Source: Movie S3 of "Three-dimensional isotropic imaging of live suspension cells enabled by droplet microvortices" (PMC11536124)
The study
The authors enclose single live, unfixed cells in water-in-oil droplets held in a microfluidic trap array. Oil flowing past each droplet stirs the liquid inside and turns the cell, so one fixed camera can view it from many angles. These views are then used to compute a 3D reconstruction (optical projection tomography).

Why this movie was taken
It is raw footage for reconstructing the nucleus of one K562 cell (human myelogenous leukaemia line, grown in suspension). The only label is Hoechst 33342, a live-cell DNA dye, shown in grey: brighter means more signal. It is a single panel from a widefield epifluorescence microscope (DAPI filter, 100x oil objective, NA 1.3), so out-of-focus light is included. The cell outline and droplet edge are not labelled. Recorded at 150 fps (about 6.7 ms per frame); the file has 800 frames. No clock is printed. Scale bar 4 µm; about 79 nm per pixel.

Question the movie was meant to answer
What do the shape of the nucleus and the distribution of its DNA stain look like from different angles, and how does the view change over time?

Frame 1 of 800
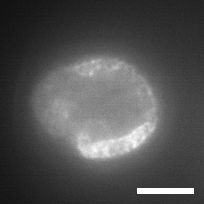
The system is the nucleus of one living K562 leukaemia cell, whose DNA is packed as chromatin inside a nuclear envelope supported by the lamina. Hoechst binds the minor groove of AT-rich DNA, so its signal reports where DNA is dense; cytoplasm, membrane and RNA-rich nucleoli stay largely dark. K562 cells grow unattached, so flow within the droplet can turn the whole cell and present the nucleus from successive angles. The experiment asks what three-dimensional shape and DNA distribution those views share.

The nucleus is probably in interphase: its chromatin forms a fine, clumpy network with a smooth outer border, and no separate condensed chromosomes are visible. It spans roughly 9 by 7 µm, but its DNA is strikingly uneven. A dense band about 1 µm thick lies along one side and ends abruptly at a notch, a thinner patch lies opposite, and a blurred lobe, probably out of focus, extends beyond the notch. Between them, a DNA-poor region several micrometres across could be a deep cytoplasmic indentation in a cup-shaped or folded nucleus, or a very large nucleolus. The notch and sharp inner edge make me favour a fold, but haze from other depths hides the answer; side views should separate the two.

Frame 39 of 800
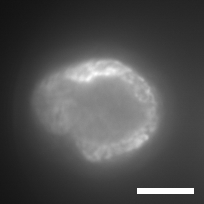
The nucleus is turning as a nearly rigid body, probably because flow in the droplet is rotating the whole cell about an axis lying roughly in the image plane. Over about 0.25 s, the thin chromatin patch steadily sharpens and thickens into a dense band while the band opposite fades and blurs. The overall outline and notch persist. Large-scale chromatin movement or a change in dye binding would hardly trade signal between opposite sides this quickly; one wall is more likely tilting into focus as the other leaves it. The first note's contrast between a dense band and a thin patch was therefore at least partly an effect of viewing angle.

The clumpy chromatin now forms a more continuous C around the DNA-poor region, which stays about 5 µm across and opens toward the blurred lobe. This modestly supports a cup or fold, though a large nucleolus is not excluded. The turn is still too small for a true side view.

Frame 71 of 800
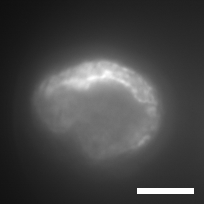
The nucleus keeps turning steadily in the same direction, so the focal plane now cuts a different part of its shell. Over about 0.21 s the chromatin on one side sharpens into a continuous arch nearly 8 µm long that reaches into the previously blurred lobe, showing that the lobe belongs to the same nuclear body. The opposite wall fades to a short streak, but its hazy outline remains, so its DNA has probably moved out of focus rather than away.

A thin, Hoechst-bright rim now lines the arch's inner face and curves around its rounded end. Dense chromatin in many cells is tethered to lamina under the envelope, so this rim could mark envelope lining a deep fold; heterochromatin around a nucleolus could look similar. The in-focus C has become an arch open on one side, which fits a cup slightly better than an enclosed nucleolus, but the out-of-focus wall may still close it.

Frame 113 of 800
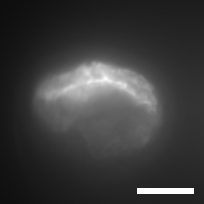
The nucleus continues the same slow turn as one body, and its chromatin keeps its internal arrangement. A bright, branched chromatin knot on the arch's inner face stays recognisable throughout while shifting about 0.4 µm toward the DNA-poor region in 0.28 s, as expected if the whole structure is tilting rather than its DNA reorganising.

The dense inner rim becomes smoother and more continuous, now spanning about 7 µm. Because it stays a line as the viewing angle changes, it is probably a sheet of dense chromatin cut nearly edge-on, not a single thread. The thick clump beside it blurs into haze on the inner side, suggesting that this wall slopes away from the focal plane. Peripheral heterochromatin lining an infolded envelope would fit, but without a lamin label this remains a guess.

The opposite streak disappears, leaving only a faint rounded outline. That wall has probably moved further out of focus, so its absence here does not prove that the cup is open.

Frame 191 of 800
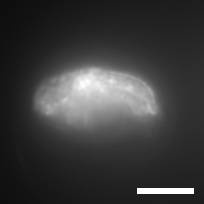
The nucleus turns into something close to a true side view, which shows that it is not a ball but a curved cap. Over about 0.52 s its extent across the turn falls from roughly 6.6 to 4.4 µm while its long dimension stays near 8.7 µm, so the rotation axis runs along the long dimension. The faint opposite wall draws in toward the arch as it fades, as foreshortening predicts. A rounded nucleus enclosing a large nucleolus should have kept a rounder outline, so a cup, or a curved ring, now fits much better; a complete floor is still unproven.

The dense inner rim breaks into patches and haze, consistent with a chromatin sheet tipping away from edge-on. A smooth, thin rim sharpens along the outer convex side, probably peripheral chromatin beneath the envelope. One chromatin knot brightens and its neighbour fades; with out-of-focus light included, this more likely reflects DNA lining up along the viewing direction than condensation.

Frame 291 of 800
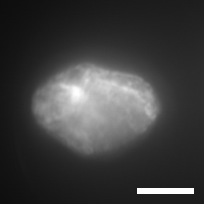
The nucleus rotates past its side view and broadens again, probably turning its convex back into view. Over about 0.67 s its extent across the turn grows steadily from 4.4 to 6.5 µm, while its long dimension stays near 9 µm. That is foreshortening in reverse; a nucleus is unlikely to swell this much so quickly.

Textured chromatin now fills the outline, with no large DNA-poor gap like the one in the first face-on view. A curved ring should show its hole from both faces, so a cup with a chromatin floor now fits better, although out-of-focus light could partly mask an opening.

The bright knot tightens and moves about 0.9 µm inward from the former convex edge, continuing its earlier direction. Bright ridges sharpen beside it, one about 3 µm long, possibly dense chromatin along envelope creases. A DNA-poor patch under 1 µm wide also appears between the knot and the outer edge; it could be a small nucleolus or a shallow dimple, which Hoechst alone cannot distinguish.

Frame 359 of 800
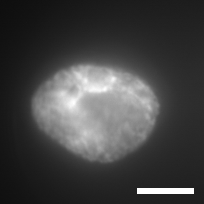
The nucleus turns almost fully onto its opposite broad face. Over about 0.45 s its extent across the turn grows only from 6.5 to 6.9 µm and then levels off, while its length stays near 9 µm. The knot keeps drifting the same way, by about 0.8 µm, so the chromatin still moves as one body.

The ridge seen earlier shifts inward and proves to be the border of a DNA-poor region about 4 µm across. Part of it sharpens into a bright bar about 1.5 µm long, probably a dense chromatin sheet coming edge-on and into focus rather than newly condensing. This region need not be a hole: its signal is about 0.8 of the surrounding walls' and faintly mottled, whereas the gap on the first face reached about 0.7 and looked smoother. A thin chromatin floor lying out of focus across the cup, now nearer the focal plane, would explain both views, though haze and an enclosed DNA-poor body are not excluded.

Bright arms rise from the bar around a dimmer pocket nearly 2 µm wide, either a nucleolus with perinucleolar heterochromatin or a small envelope fold. The little dark patch beside the knot travels with it and persists, so it is a real structure.

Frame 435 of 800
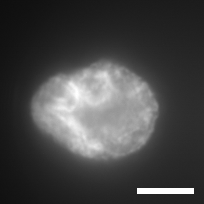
The nucleus continues turning in the same direction across its broad face. Over about 0.51 s its outline stays near 9 by 7 µm, while the DNA-poor pocket and the small dark patch both move inward from the edge by about 0.8 µm, keeping their relative places as in rigid rotation.

The bright bar broadens and softens as the pocket's chromatin border closes into a rough ring about 2 µm across. Because the border now surrounds the pocket, a nucleolus with perinucleolar heterochromatin, or a pit facing the camera, fits better than a simple edge-on crease.

A shallow notch opens in the outline, and a dense ridge sharpens just inside it. Another ridge, about 3 µm long, emerges along the large DNA-poor region's border. Together they may mark a groove partly dividing the nucleus into a small and a large lobe.

Mottled chromatin becomes clearer at the large region's far margin, narrowing it. That modestly favours a sloping wall or thin floor, but out-of-focus light still prevents a firm answer.

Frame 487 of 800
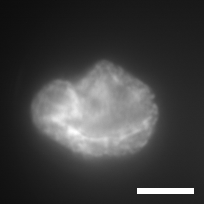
The nucleus keeps turning as one body, bringing the groove suggested in the last note into profile. Over about 0.35 s the outline's notch deepens from roughly 0.2 to 0.7 µm and sets off a rounded lobe about 3 µm across, while overall length stays near 9 µm. Active lobing would hardly be this fast without disturbing the chromatin, so a pre-existing cleft coming into view is more likely.

The ridge and the mottled chromatin at the far margin of the DNA-poor region sharpen into one thin, curved rim over 7 µm long. This favours a sloping wall, now nearly edge-on, over a floor for that margin. The rim resembles the smooth inner rim seen earlier and probably marks dense chromatin lining a large concavity; a nucleolar border remains possible.

The ringed pocket moves about 0.8 µm farther inward and its border blurs, probably leaving focus. Its dark centre persists, so nucleolus and pit remain unresolved.

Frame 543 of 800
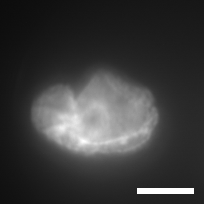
The nucleus keeps turning about its long dimension, now heading for a second side view. Over about 0.37 s its extent across the turn falls from 6.7 to 5.8 µm while its length stays near 9 µm, which is foreshortening rather than shrinkage. The pointed edge beside the cleft draws in and loses its chromatin texture as it leaves focus. The cleft opens further, to about 0.9 µm below the small lobe's top, supporting a pre-existing groove.

The dense rim becomes smoother and shifts about 0.4 µm outward, and the chromatin band beyond it narrows from roughly 1.3 to 0.7 µm. This fits a curved sheet lining the large concavity, seen more nearly edge-on.

The ringed pocket travels about 1 µm, and its border becomes rounder and clearer, so the last note's suggestion that it was simply leaving focus was wrong. Staying round through the turn favours a roughly spherical nucleolus with perinucleolar chromatin over a pit, although defocus also rounds shapes.

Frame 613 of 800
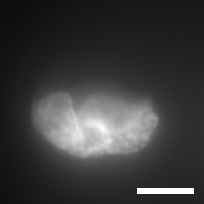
The nucleus reaches its second near-side view, and its flattened shape is reproduced. Over about 0.47 s its extent across the turn falls from 5.8 to 4.5 µm while its length stays near 9 µm, almost matching the first side view at 4.4 µm. If these views are half a turn apart, the nucleus has rotated without measurable deformation, at roughly 65° per second.

The dense rim merges with the outer edge and gives way to granular chromatin. A sheet tipping away from edge-on explains this better than a free strand would. The small lobe's flank sharpens into a line about 3 µm long, suggesting that the cleft continues as a groove across the nucleus rather than just nicking its border.

The ringed pocket moves about 1.3 µm, and its border brightens and sharpens, mostly late, as it probably comes into focus. It has looked roughly round through an estimated 75° of rotation, which strengthens the case for a nucleolus with perinucleolar heterochromatin over a pit. A nucleolar marker would be needed to confirm it.

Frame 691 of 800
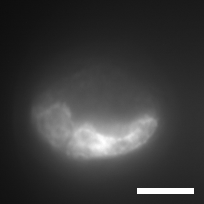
The nucleus turns past its second side view, and its two walls separate again around the DNA-poor concavity. Over about 0.52 s, one wall sharpens into a dense chromatin crescent. The hazy sheet above it draws down by nearly 2 µm, probably tilting toward edge-on. The opposite wall emerges late as a faint dome, bringing the full extent across the turn back to roughly 6.5 µm. This reverses the foreshortening, and the similar broadening after the first side view again argues against deformation. The dim, smooth gap fits an open-sided cup, but out-of-focus light still hides whether it has a floor.

The small lobe dims as it leaves best focus, while a dark seam now separates it from the crescent almost to the convex edge. This supports a true groove across the nucleus.

The ringed pocket loses its round border as its bright arc collapses into a dense patch. That is expected if a DNA-poor body lying inside the wall turns from face-on to edge-on, so its chromatin border overlaps along the line of sight. A pit would lose its ring in the same way, so this view does not undo the case for a nucleolus. The smaller ring beside the patch may be a different structure.

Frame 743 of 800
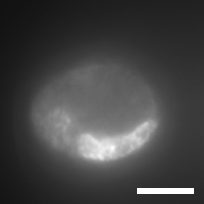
The nucleus keeps turning onto its broad face and is closing in on the view it showed at the start. Over about 0.35 s its extent across the turn rises gradually from about 6.5 to 6.9 µm while its length stays near 9 µm. A dense crescent ending abruptly beside a blurred lobe, with a faint wall opposite, again surrounds a DNA-poor region nearly 5 µm across. Such a return after nearly one turn fits the earlier speed estimate and means the nucleus kept its shape for about 5 s.

The hazy sheet inside the crescent draws back by about 1 µm and merges with the crescent's inner rim, as expected if the concavity's side wall is tipping edge-on. The groove beside the small lobe widens as the crescent's end blurs away. The smaller ring fills with granular chromatin, so it was probably an optical section through folded or clumped chromatin rather than a clear nucleolus. Diffuse signal still fills the gap, leaving the floor unresolved.

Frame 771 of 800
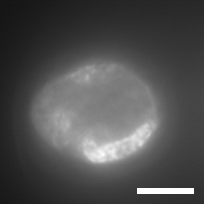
The nucleus completes its turn, returning its opposite wall to focus and closely restoring the first view: a dense band ending at a notch, a thin patch opposite and a blurred lobe. Over about 0.19 s, granular chromatin about 3 µm long sharpens steadily in that wall, while the dense crescent thins at its middle from roughly 1.6 to 1.4 µm and leaves haze along its inner face. Two walls tilting through the focal plane explain this better than chromatin moving between them. The notch, lobe and opposite patch reappear together, so the nucleus has kept its large-scale shape, although repeated frames would make the true rotation speed uncertain.

A faint, thin rim now also links the opposite patch toward the crescent's far end. It probably marks peripheral chromatin, so that side of the DNA-poor region is bounded too. A wall all the way round still fits a cup: in the two side views the hollow faced opposite ways across the turn, so in a broad view like this one its mouth lies along the line of sight and its wall should appear as a ring. Haze within the gap rises along with the surrounding glow, so it does not reveal a floor.

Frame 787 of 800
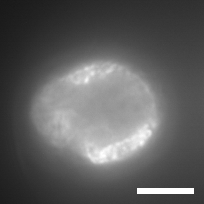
The nucleus keeps turning slowly as one body and repeats the exchange of focus between its walls described at the start. Over about 0.11 s its outline stays near 9 by 7 µm, while granules and short ridges in the opposite wall sharpen steadily without changing their arrangement, including a compact clump on its inner border. The crescent's end at the notch becomes hazier and narrower. Rotation bringing existing chromatin into focus explains this better than condensation. Glow also rises around the nucleus, so brightness alone does not indicate more bound Hoechst.

The thin rim linking the two walls gains faint granular patches, supporting the last note's view that this side of the DNA-poor region is bounded by peripheral chromatin. That could be the near-edge-on side of a cup or chromatin around an enclosed DNA-poor body. The gap brightens only along with the general glow and gains no clear texture, so a chromatin floor remains unproven.

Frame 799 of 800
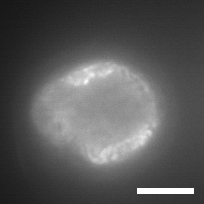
The nucleus keeps turning as one body, and its shape hardly changes in this last 0.08 s: the outline stays near 9 by 7 µm with notch and lobe in place. The bright clump on the opposite wall shifts only about 0.1 µm toward the DNA-poor region, the direction expected from continued rotation. The crescent dims and loses some contrast, but grain increases, as it also did in the movie's first frames, and each frame is scaled to its own brightest point, so this is no evidence of DNA loss or decondensation.

Small dark gaps now break up the thin linking rim, which fits clumped peripheral chromatin coming into focus. In the blurred lobe, streaky signal resolves into a hazy ring around a dark spot about 0.3 µm wide, perhaps a small nucleolus or pit, though defocus can also create rings.

Overall, the nucleus keeps its shape through slightly more than one full turn, since this last view resembles one from about 0.2-0.3 s into the movie rather than the first. Combining the views over the whole turn gives a bowl about 9 by 7 by 5 µm, open on one side, with a continuous chromatin floor roughly 1.5-2 µm thick after blur. The DNA-poor region is therefore most likely a deep indentation holding cytoplasm, not a giant enclosed nucleolus.

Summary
The living K562 cell is carried round by flow in its droplet, and its nucleus turns with it as one nearly rigid body about its long dimension. Hoechst marks DNA-dense chromatin, so each angle brings different walls into focus. The nucleus starts as a broad outline of about 9 by 7 µm, with chromatin around a DNA-poor region. By 1.3 s it is a curved cap 4.4 µm across; by about 3.2 s its other broad face reveals a cleft and a small lobe. A second side view comes at 4.1 s, and the walls separate again by 4.6 s.

The opening view returns at about 5.1 s, after roughly 760 frames. The last frame resembles one from 0.2–0.3 s into the movie, so the nucleus completes slightly more than one turn, at about 71° per second; if every frame is shown twice, the true speed is double. The return to shape indicates little deformation or large-scale chromatin movement, and no mitotic condensation is visible. Each frame is scaled to its own brightest point, so brightness changes between frames do not measure DNA.

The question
The movie answers most of this. The nucleus is a bowl, not a sphere: frames 191 and 613 show its narrow profile, and frames 1 and 487 its broad faces. A tomographic reconstruction made from these frames for this check measures about 9 by 7 by 5 µm. Its chromatin is granular and lies in a curved wall around a hollow about 5 µm across near the mouth. The floor is continuous and about 1.5–2 µm thick after blur. Each half-turn alone gives the same floor, and no chromatin closes the mouth. A groove separates a small lobe (frames 487 and 691). The ringed pocket (frames 435–613) lies inside the wall, with chromatin on both faces, so a nucleolus fits better than a pit; it has no marker. The view changes mainly because walls tilt and enter or leave focus. Sizes use the printed scale bar, and widefield blur makes walls look thicker.

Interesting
1. The nucleus holds a deep, open concavity (frames 1, 191, 691). It may house the centrosome and Golgi: in retinoic-acid-treated HL-60 leukaemia cells the centrosomal region is often surrounded by nuclear lobes (PMC516025). I am confident of the concavity, but its contents are a guess. Label lamina, centrosome, Golgi and nucleoli. If microtubules shape the bowl, depolymerising them as nuclei re-form and grow should reduce it; short treatment may not, since 2–4 h of cytoskeletal drugs left HL-60 nuclear shape unchanged, whereas long nocodazole exposure prevented lobulation (PMC516025).

2. A cleft separates a lobe about 3 µm across (frames 487, 691). It could reflect a weak lamina, lobing linked to polyploidy, or faulty nuclear reassembly after mitosis, where misplaced microtubules make lobed nuclei in HeLa cells lacking YB-1 (PMC4350100). I am confident of the groove but not its cause. Image lamins and DNA content in many cells, and follow cells from division: a lobe already present in early G1 would favour reassembly.

3. A dense chromatin rim over 7 µm long lines the concave side (frame 487). It may be heterochromatin tethered to infolded envelope. I am moderately confident, because an edge-on sheet also looks brighter. Compare reconstructed DNA density at the concave and convex faces with lamin and H3K9me3 labelling, before and after blocking H3K9 methylation.

